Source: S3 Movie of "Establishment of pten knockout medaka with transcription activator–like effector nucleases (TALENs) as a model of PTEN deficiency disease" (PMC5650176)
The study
PTEN is a phosphatase that antagonises PI3K-AKT signalling. Medaka fish (Oryzias latipes) have two PTEN genes, ptena and ptenb. The authors mutate both with TALENs, examine the resulting fish and embryos, and test inhibitors of the PI3K-AKT pathway on the double mutants.

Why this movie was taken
It is the no-drug control for movies of double-knockout embryos given inhibitors such as LY294002; other movies show an untreated wild-type embryo. It shows one living embryo, ptena-/- ptenb-/- (deletions in both genes, each predicted to truncate the phosphatase domain), not treated with drug. Moving images were captured with a Keyence Biorevo BZ-9000 microscope. The frames look like transmitted-light colour images; no fluorescent marker is mentioned, so colours are those of the embryo itself. Single panel with black side bars. The embryo's age, frame interval, playback speed and scale are not given for this movie, and no clock or scale bar is visible.

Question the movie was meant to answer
What do the blood vessels and any movement of blood look like in a double-knockout embryo without drug?

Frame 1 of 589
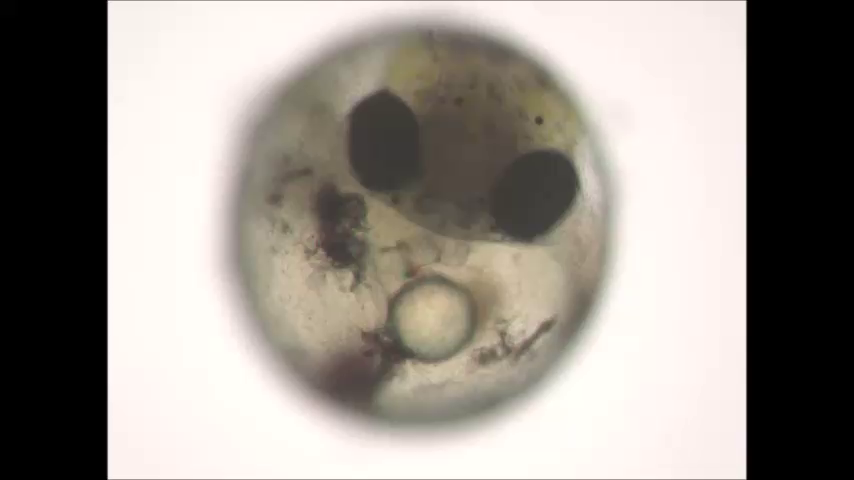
This is a living medaka embryo lacking functional Ptena and Ptenb, curled over its yolk with the head toward us. The retinal pigment epithelium already makes both eyes opaque, so organ formation is well advanced; the brain lies between them, and the clear sphere on the yolk beyond the snout is probably the oil droplet, a lipid store. In normal medaka a tubular heart stretches from beneath the head onto the yolk, and large yolk veins return blood to it [PMC6603046]; in this study's wild-type embryo such blood-filled veins ring the droplet and cross the yolk. PTEN removes the PIP3 that PI3K makes. Zebrafish without it sprout extra vessels, although their first vessels form normally [PMC3759335].

Here I cannot trace a blood-filled vein across the yolk. Instead a large, haemoglobin-coloured patch sits at the yolk's margin beyond the droplet, redder than the melanophores beside it: most likely red cells that have formed but lie pooled. The melanophores form dense, irregular clumps beside one eye and against the droplet. A tiny coloured spot sits between snout and droplet, where the heart is expected; it may be blood or colour fringing from motion. One frame cannot reveal heartbeat or flow.

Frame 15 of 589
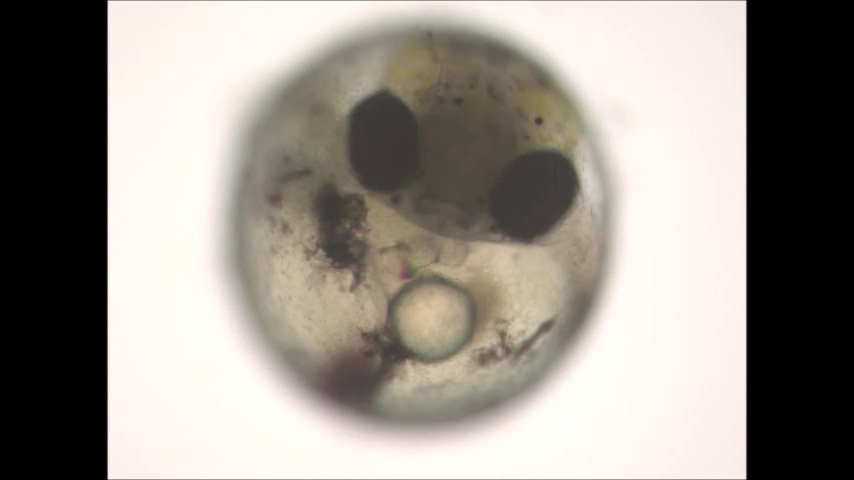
A small structure between the snout and the oil droplet is probably moving, and a beating heart is the likeliest cause. The spot changes hue and its fringes separate while the eyes, droplet and melanophore clumps beside it hold still. If the camera records its colour channels one after another, a structure that shifts between exposures would produce exactly this fringing. This weakens my earlier reading of the spot as haemoglobin: its hue now looks more like a sign of motion than of blood pigment.

In normal medaka, the heart tube lies in this region, and its muscle contracts without needing nerve input, so a beat here would mean that cardiac muscle works without either Pten. I cannot follow a chamber filling and emptying, however, and a pulsing vessel or a twitch could also displace the spot. No stream of blood cells is resolved across the yolk, so even if the heart is beating, effective circulation remains unproven.

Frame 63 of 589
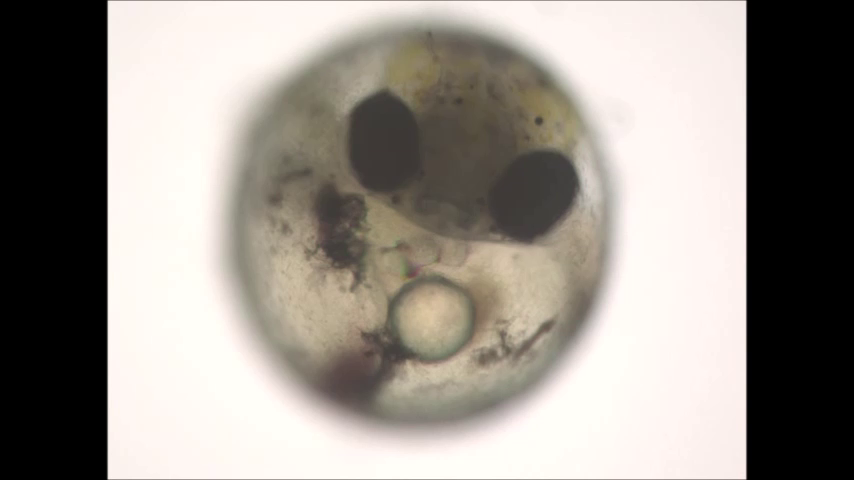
The tissue between snout and oil droplet keeps changing position, as a beating heart would. The video assembles each picture from three exposures, one renewed about every eight frames, so a fringe can outlast the movement by up to 24 frames. The strong fringes at the start, the weaker ones in the middle and the new order of hues by frame 63 are therefore different combinations of heart positions, not bouts of beating with rests between them.

The fringes also reach the pale, rounded outline beside the spot and the near edge of the melanophore clump, so the moving part is probably chamber-sized and may tug on the yolk surface around it. The droplet's rim is only faintly fringed, and the head is almost still.

This strengthens the case for a working heart without either Pten, though the rounded outlines could also be small oil droplets jostled by a neighbour, and six exposures are too few to give a beat rate. The melanophore clumps and the haemoglobin-coloured pool beyond the droplet keep their outlines, and no column or stream of blood cells crosses the yolk: movement here is not yet evidence of circulation.

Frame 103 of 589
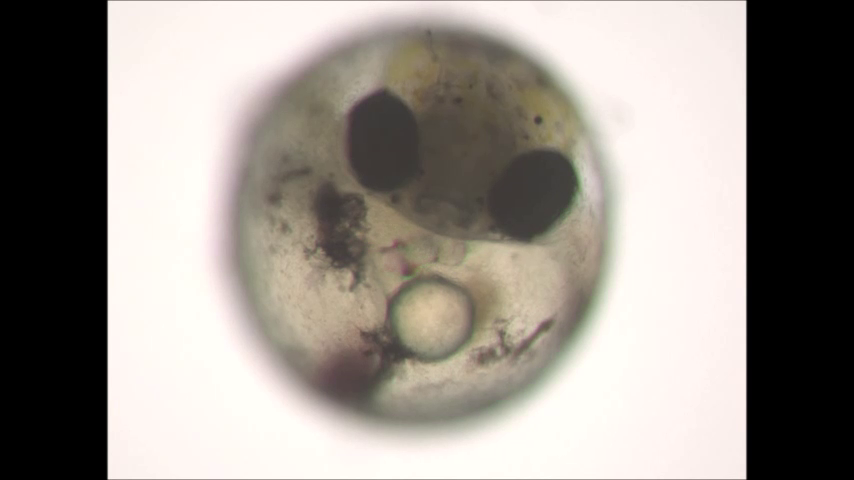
The tissue between snout and oil droplet keeps moving, and until frame 103 it moves almost alone: each new colour exposure catches it in a different place while the eyes, droplet rim and pigment clumps stay nearly clean. Motion that recurs at one site in an otherwise still embryo fits a self-paced heartbeat better than a passing twitch, so cardiac muscle probably contracts without either Pten. The exposures so far are too few to give a rate, and I cannot see a chamber fill and empty.

At frame 103 the newest exposure alone catches the whole egg displaced, by roughly a thousandth of its width; both eyes, the droplet and the egg's outer edge fringe together. Trunk muscle flexing inside the egg could do this, but so could a nudge to the dish. In the same exposure the spot against the droplet and the compartment beside it change much more strongly than the eyes, so the heart region was probably displaced in its own right as well.

The melanophore clumps and the pooled blood beyond the droplet keep their arrangement, and no blood stream is resolved across the yolk.

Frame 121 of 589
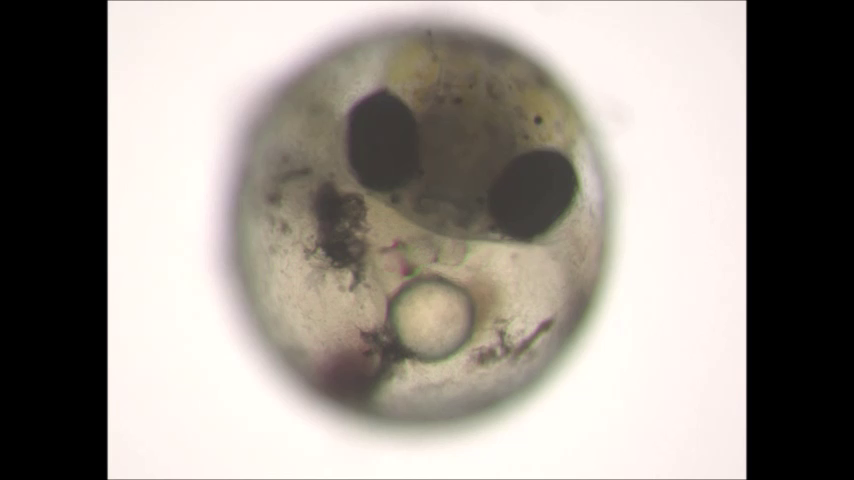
The tissue between snout and oil droplet has moved, but little new motion can be read in this short interval. Only two of the three colour exposures are renewed, at about frames 111 and 119; the one that caught the heart and the whole egg displaced at frame 103 is still on display. The fringes therefore keep the same arrangement because they are held over, and their sharpening at frame 121 comes from the video refreshing its compression, not from a stronger contraction.

The newly renewed exposures show the eyes and droplet almost back at their usual places. The whole-egg shift was thus real but brief, as a small muscle flex or a nudge would be; the persistent fringe along the egg's edge is a record of it, not a continuing movement. Separate heartbeats and a contraction-relaxation cycle cannot be identified from two exposures.

The melanophores neither spread nor rearrange, and no column of moving cells appears on the yolk. The haemoglobin-coloured pool stays at the margin. Contraction remains likely; circulation remains undemonstrated.

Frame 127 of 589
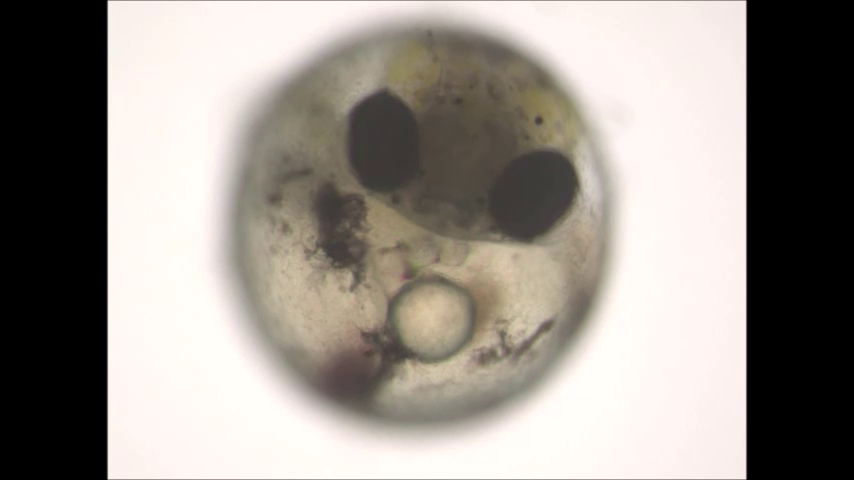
The heart region has moved to a new position and the embryo around it is back where it was. At frame 127 the colour exposure that had caught the egg displaced is finally renewed. The fringes around the eyes, droplet and egg edge vanish with it, and the eyes now sit at their usual place to within a small fraction of a pixel, so the earlier whole-egg movement left no lasting shift.

The tissue against the droplet changes strongly in this same exposure, and fringes remain at the spot and, more weakly, on the pale rounded outlines. With the rest of the embryo still, those remaining differences record a local movement, most simply cardiac muscle contracting and relaxing. Whether the spot is itself heart or a pigment cell pulled along by neighbouring muscle cannot be told, and one new exposure cannot separate beats.

The brownish haze beside the droplet stays unchanged; it could be out-of-focus blood or pigment. No stream of blood cells is seen on the yolk.

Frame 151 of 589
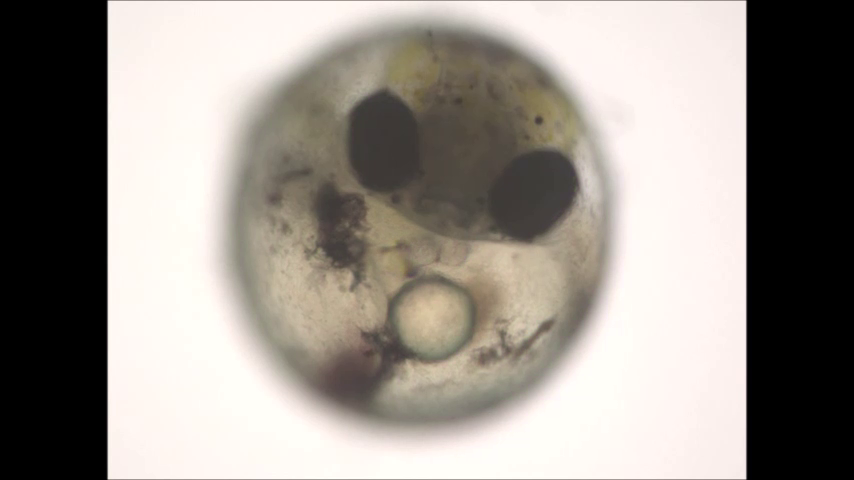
The heart region changes position again while the rest of the embryo rests. A tint appears across the pale compartment nearest the large melanophore clump when one colour exposure is renewed at about frame 143, and the spot touching the droplet turns almost plain dark when another is renewed at 151. Each change therefore marks where the tissue was at one instant, rather than a process taking several frames.

A change across an interior suggests a compartment rather than a jostled edge, which favours a heart chamber or vessel over a solid pigment cell there. Blood entering could darken it, but so could a wall caught in a different position. I cannot call it filling, nor read a beat rate.

A second, slower change begins on the yolk. The haemoglobin-coloured pool beyond the droplet starts to extend a faint, reddish fringe headward beside the clump that abuts the droplet. Red cells may be seeping across the yolk surface, though a slow shift of that surface could also carry the pool. Nothing streams, so this is not circulation. The eyes, droplet, melanophores and brownish haze stay put.

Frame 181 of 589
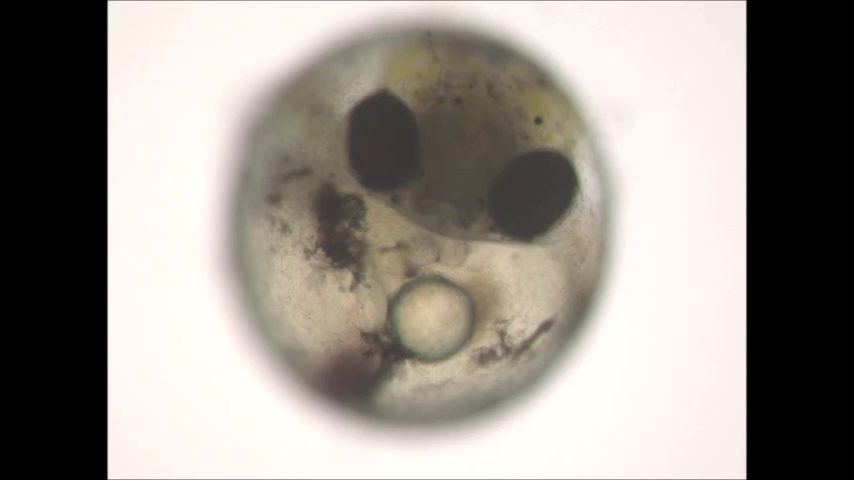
The heart region is caught in another part of its movement, and the pale compartment beside the large melanophore clump returns toward its usual look. Its tint lasts through frame 161 and is mostly gone by 171 because the exposure that caught it was renewed at about 168; the compartment had changed back by then, and the apparent slow fade says nothing about how long that took. A reversible change suits a chamber or vessel that contracts and relaxes, and argues against blood pooling there for good, although blood draining and a wall returning to rest would look alike.

The dark spot against the droplet differs again in the later exposures. The rounded outline farthest from the clump looks more angular by 181, but the video refreshes its compression just then and the snout's internal contours sharpen too, so this is not evidence that tissue deformed it.

The melanophores stay put. The reddish fringe that the blood pool has extended over the yolk remains, with no clear further advance, and no blood cells are seen streaming: contraction remains likely, circulation unproven.

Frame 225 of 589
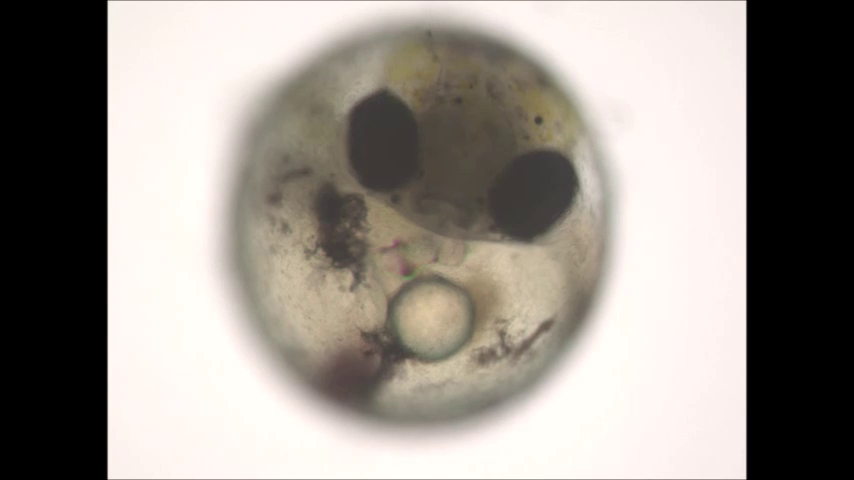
The heart region keeps beating, and a rhythm now shows: the pattern of fringes at frame 225 is the one seen at 103-125, about 122 frames earlier. Taken one exposure at a time, the movement repeats about every 20 frames. An exposure only every eight frames cannot exclude a faster beat, the nearest alternative being one every 13-14 frames. The two tints seen here, one by frame 188 and a roughly complementary one by 225, are not two bouts with a rest between. They are displacements caught in different colour exposures as the exposure rhythm slips against the heartbeat.

Haemoglobin would not turn to its complementary colour, so the compartment's tint is motion or a change in transparency, not dilute blood. The dark spot, a nearby pigment process and the rounded outlines are fringed together at 225, while eyes and melanophores hold nearly still. Contracting cardiac muscle could move connected chambers or tug on passive neighbours.

The blood pool's reddish fringe reaches a little farther over the yolk, slowly and without any stream of cells, so effective circulation remains undemonstrated.

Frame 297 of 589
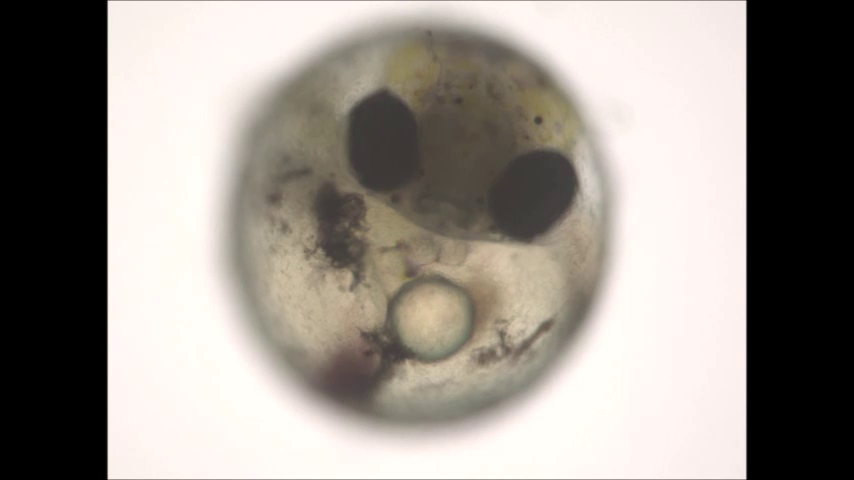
The heart keeps beating steadily through this interval; the apparent quietening is not a pause. Exposures up to frame 297 still fit one movement about every 20 frames, or about 13.5 if the beat is faster than the exposures can follow. The strong fringing through 247 is one displaced exposure held on display until about 249. The tint at 273-285 beside the dark spot comes from another, taken at about 265. By 297 the three exposures happen to show similar positions, so the fringes nearly cancel even though the tissue is still moving between them.

With little fringing, the rounded compartments look pale, without a clear haemoglobin tint, and keep about the same size and place as at 225. If they are heart chambers, they hold few red cells; they may instead be small oil droplets or vesicles beside the heart.

The red cells seem to lie elsewhere. The pool beyond the droplet extends its reddish fringe farther across the yolk toward the heart side, at a creep. Pooled cells with a nearby beating heart suggest that the pump and the blood are poorly connected, but a hidden vessel cannot be excluded.

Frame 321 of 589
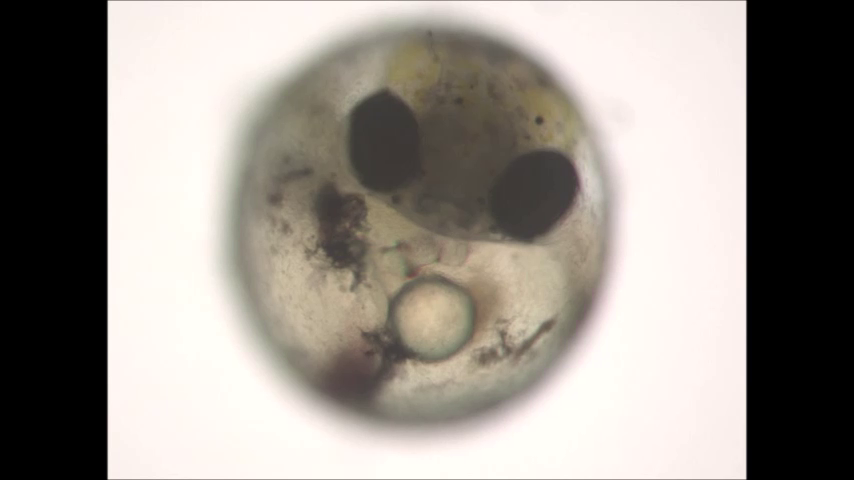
The heart continues its regular beat rather than restarting after a lull. Fringes appear at the dark spot and across the pale compartment when a new exposure arrives at about frame 305, and they remain at 313, while the eyes stay nearly clean. The timing of their appearance is set by which colour exposure is renewed, so it does not mark the start of activity. A local, repeating movement in a still embryo again fits self-paced cardiac muscle working without either Pten, though no chamber visibly empties.

At 321 the newest exposure catches the whole egg displaced: the eyes and both sides of the egg edge fringe in the same order, by far less than a hundredth of the egg's width. Since embryo and egg shift together, a small roll or nudge is likelier than the head moving inside the egg, though trunk flexing could cause the roll. The stronger fringes on the rounded outlines now partly reflect this shift.

The blood pool's fringe continues its slow advance over the yolk. No blood cells stream across it, and the brownish haze is unchanged.

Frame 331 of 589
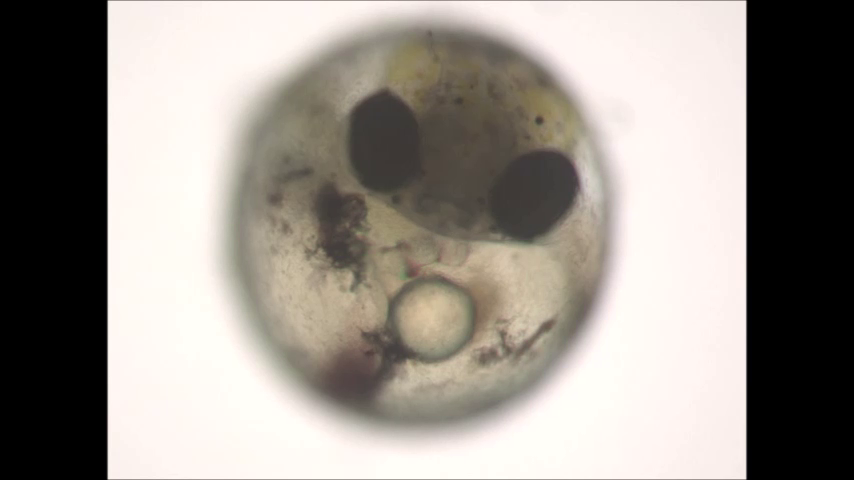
The heart region keeps moving while the rest of the egg holds its slight displacement. Only one colour exposure is renewed here, at about frame 330. It shows the eyes displaced in much the same sideways direction as at 321, so the fringes around the eyes and egg edge weaken because two exposures now agree, and the embryo has not rolled back.

The dark spot against the droplet behaves differently. It has a strong fringe at 331, with a new hue along its side facing the large melanophore clump. Because this appears with a fresh exposure in which the eyes fringe less, it records local motion, most simply cardiac muscle pulling on the spot. The pale compartment and the pigment process above it lose much of their tint in the same exposure. Part of their fringing at 321-323 may therefore have come from the egg's shift, and it is weaker evidence for chamber contraction.

The melanophores and brownish haze are unchanged. The pooled blood shows no further advance in so short an interval, and no blood cells are seen streaming across the yolk.

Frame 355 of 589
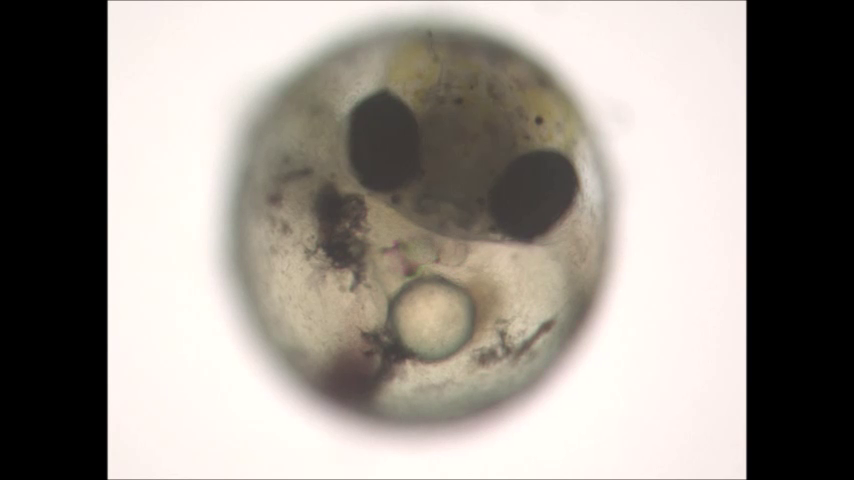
The heart region is caught displaced while the rest of the embryo is nearly still. Only the dark spot against the droplet is clearly fringed at frame 339. At about 346 a newly renewed exposure shows the spot, the pale compartment and the pigment process above it all shifted, and the neighbouring rounded outline takes a roughly opposite tint, while the eyes have almost returned to their usual place. The egg's earlier shift cannot explain a local change of this strength, so contraction of cardiac muscle regains support. Opposite tints could mean that two joined chambers change out of step, as atrium and ventricle do, but a shared wall moving between exposures would look the same.

At 355 the eyes and opposite sides of the egg edge fringe faintly too. The newest exposure has the egg back in place while an older one still shows it slightly aside, so this is mainly a record of the roll ending.

The melanophores and brownish haze are unchanged. The blood pool's reddish fringe persists without measurable advance, and no blood cells stream across the yolk.

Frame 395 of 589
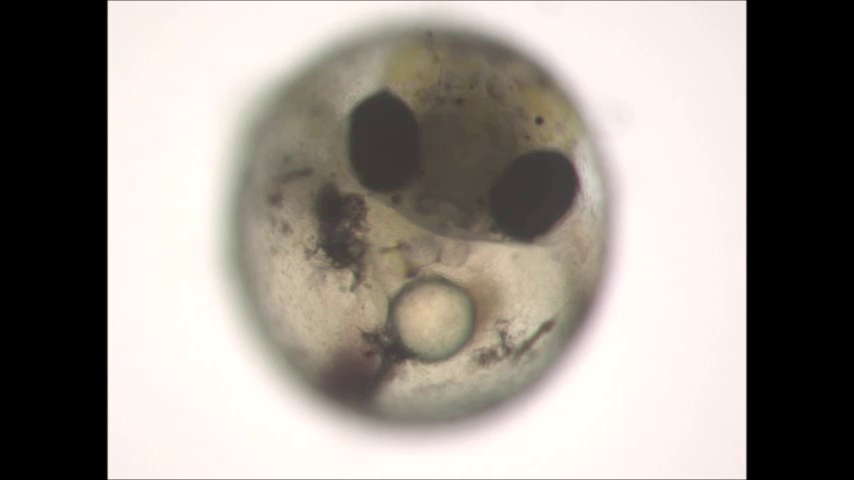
The heart keeps its beat while the rest of the embryo is nearly still, and the clearest movement is where the dark spot meets the oil droplet. One exposure at about frame 370 catches the spot strongly displaced. Its pair of opposite hues then stays on display through 388 because that exposure is not renewed until 394; the constant pattern is a held picture, not a heart held in contraction. When it is renewed, the spot looks plain dark and the compartment carries only a faint tint, so the tissue had moved back by then. The exposures as a whole still fit one movement about every 20 frames, or about 13.5.

The faint fringes along the egg edge at 395 have a separate cause: the newest exposure catches eyes and droplet together very slightly aside, another small shift of the whole egg.

The rounded compartments keep their size and place. The blood pool has advanced a little farther over the yolk surface beside the droplet's melanophore clump. Its change is gradual and shows no pulse, and no blood cells are seen streaming.

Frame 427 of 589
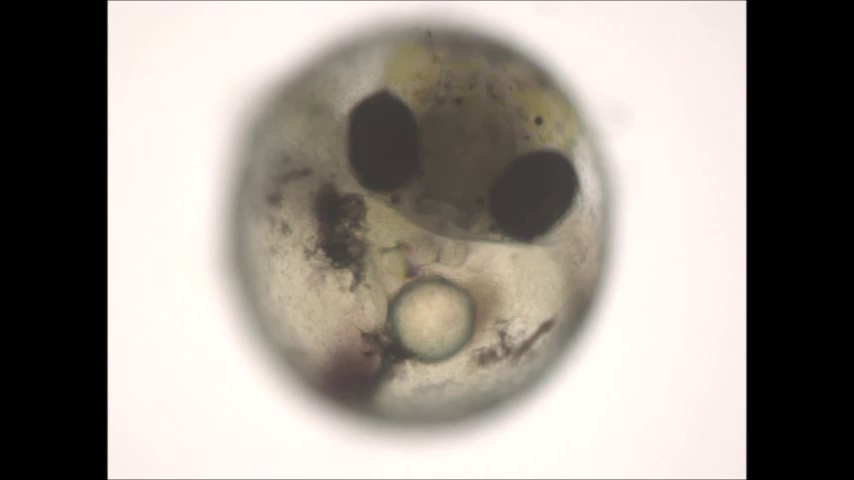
The heart region goes on beating as the slight displacement of the egg disappears. The dark spot against the droplet, plain at frame 395, shows paired opposite hues when one colour exposure is renewed at about 411. They remain on display to 427, when the pigment process above it and the neighbouring compartment's edge are fringed too. This is another phase of the same movement, not a restart after rest.

The fringes along the eye and egg edge fade almost completely once the exposure that caught the egg aside is renewed at about 419. Egg and heart therefore change independently: one was a brief shift of everything, while the other recurs at one place. That favours a local source, most simply cardiac muscle contracting without either Pten.

The rounded compartments keep their size and place, with no visible emptying. The brownish haze is unchanged, the pool's reddish fringe over the yolk is at most slightly larger, and no blood cells are seen streaming. Contraction remains better supported than circulation.

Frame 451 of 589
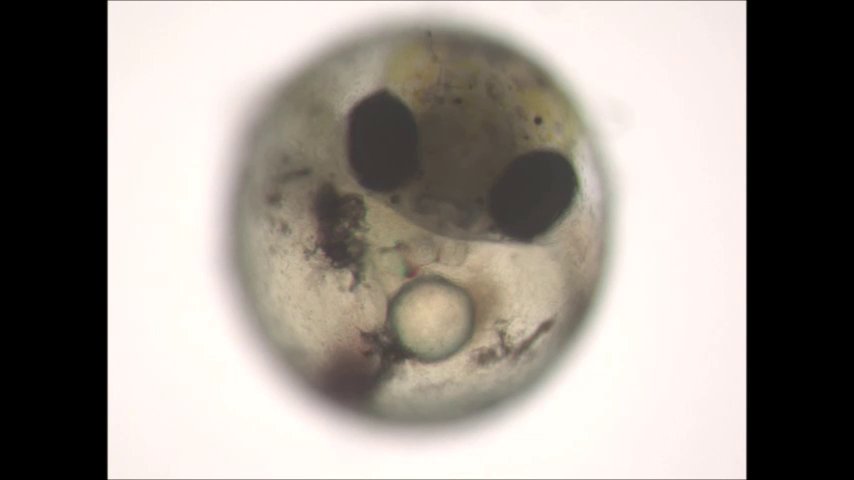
The heart region passes through further phases of its beat, joined by a slight movement of the whole egg. The paired hues at the dark spot give way when one exposure is renewed at about frame 435, and a weaker fringe stays through 447. By 451 a fresh exposure shows the spot with a sharp pair of opposite hues and the pale compartment tinted across its interior. The weaker fringe is not a quieter heart; the exposures then on display simply caught more similar positions.

The exposure renewed at about 443 also catches the eyes and droplet slightly aside, and the eyes and egg edge remain faintly fringed from then. A gentle nudge or trunk flexing could move everything this way. In the exposure at 451 the eyes are nearly back while the spot is strongly displaced, so its change is local, most simply contracting cardiac muscle.

The rounded compartments do not visibly empty and the brownish haze is unchanged. The blood pool's fringe creeps on over the yolk and looks a little redder, but no stream of cells crosses the yolk; circulation cannot be established.

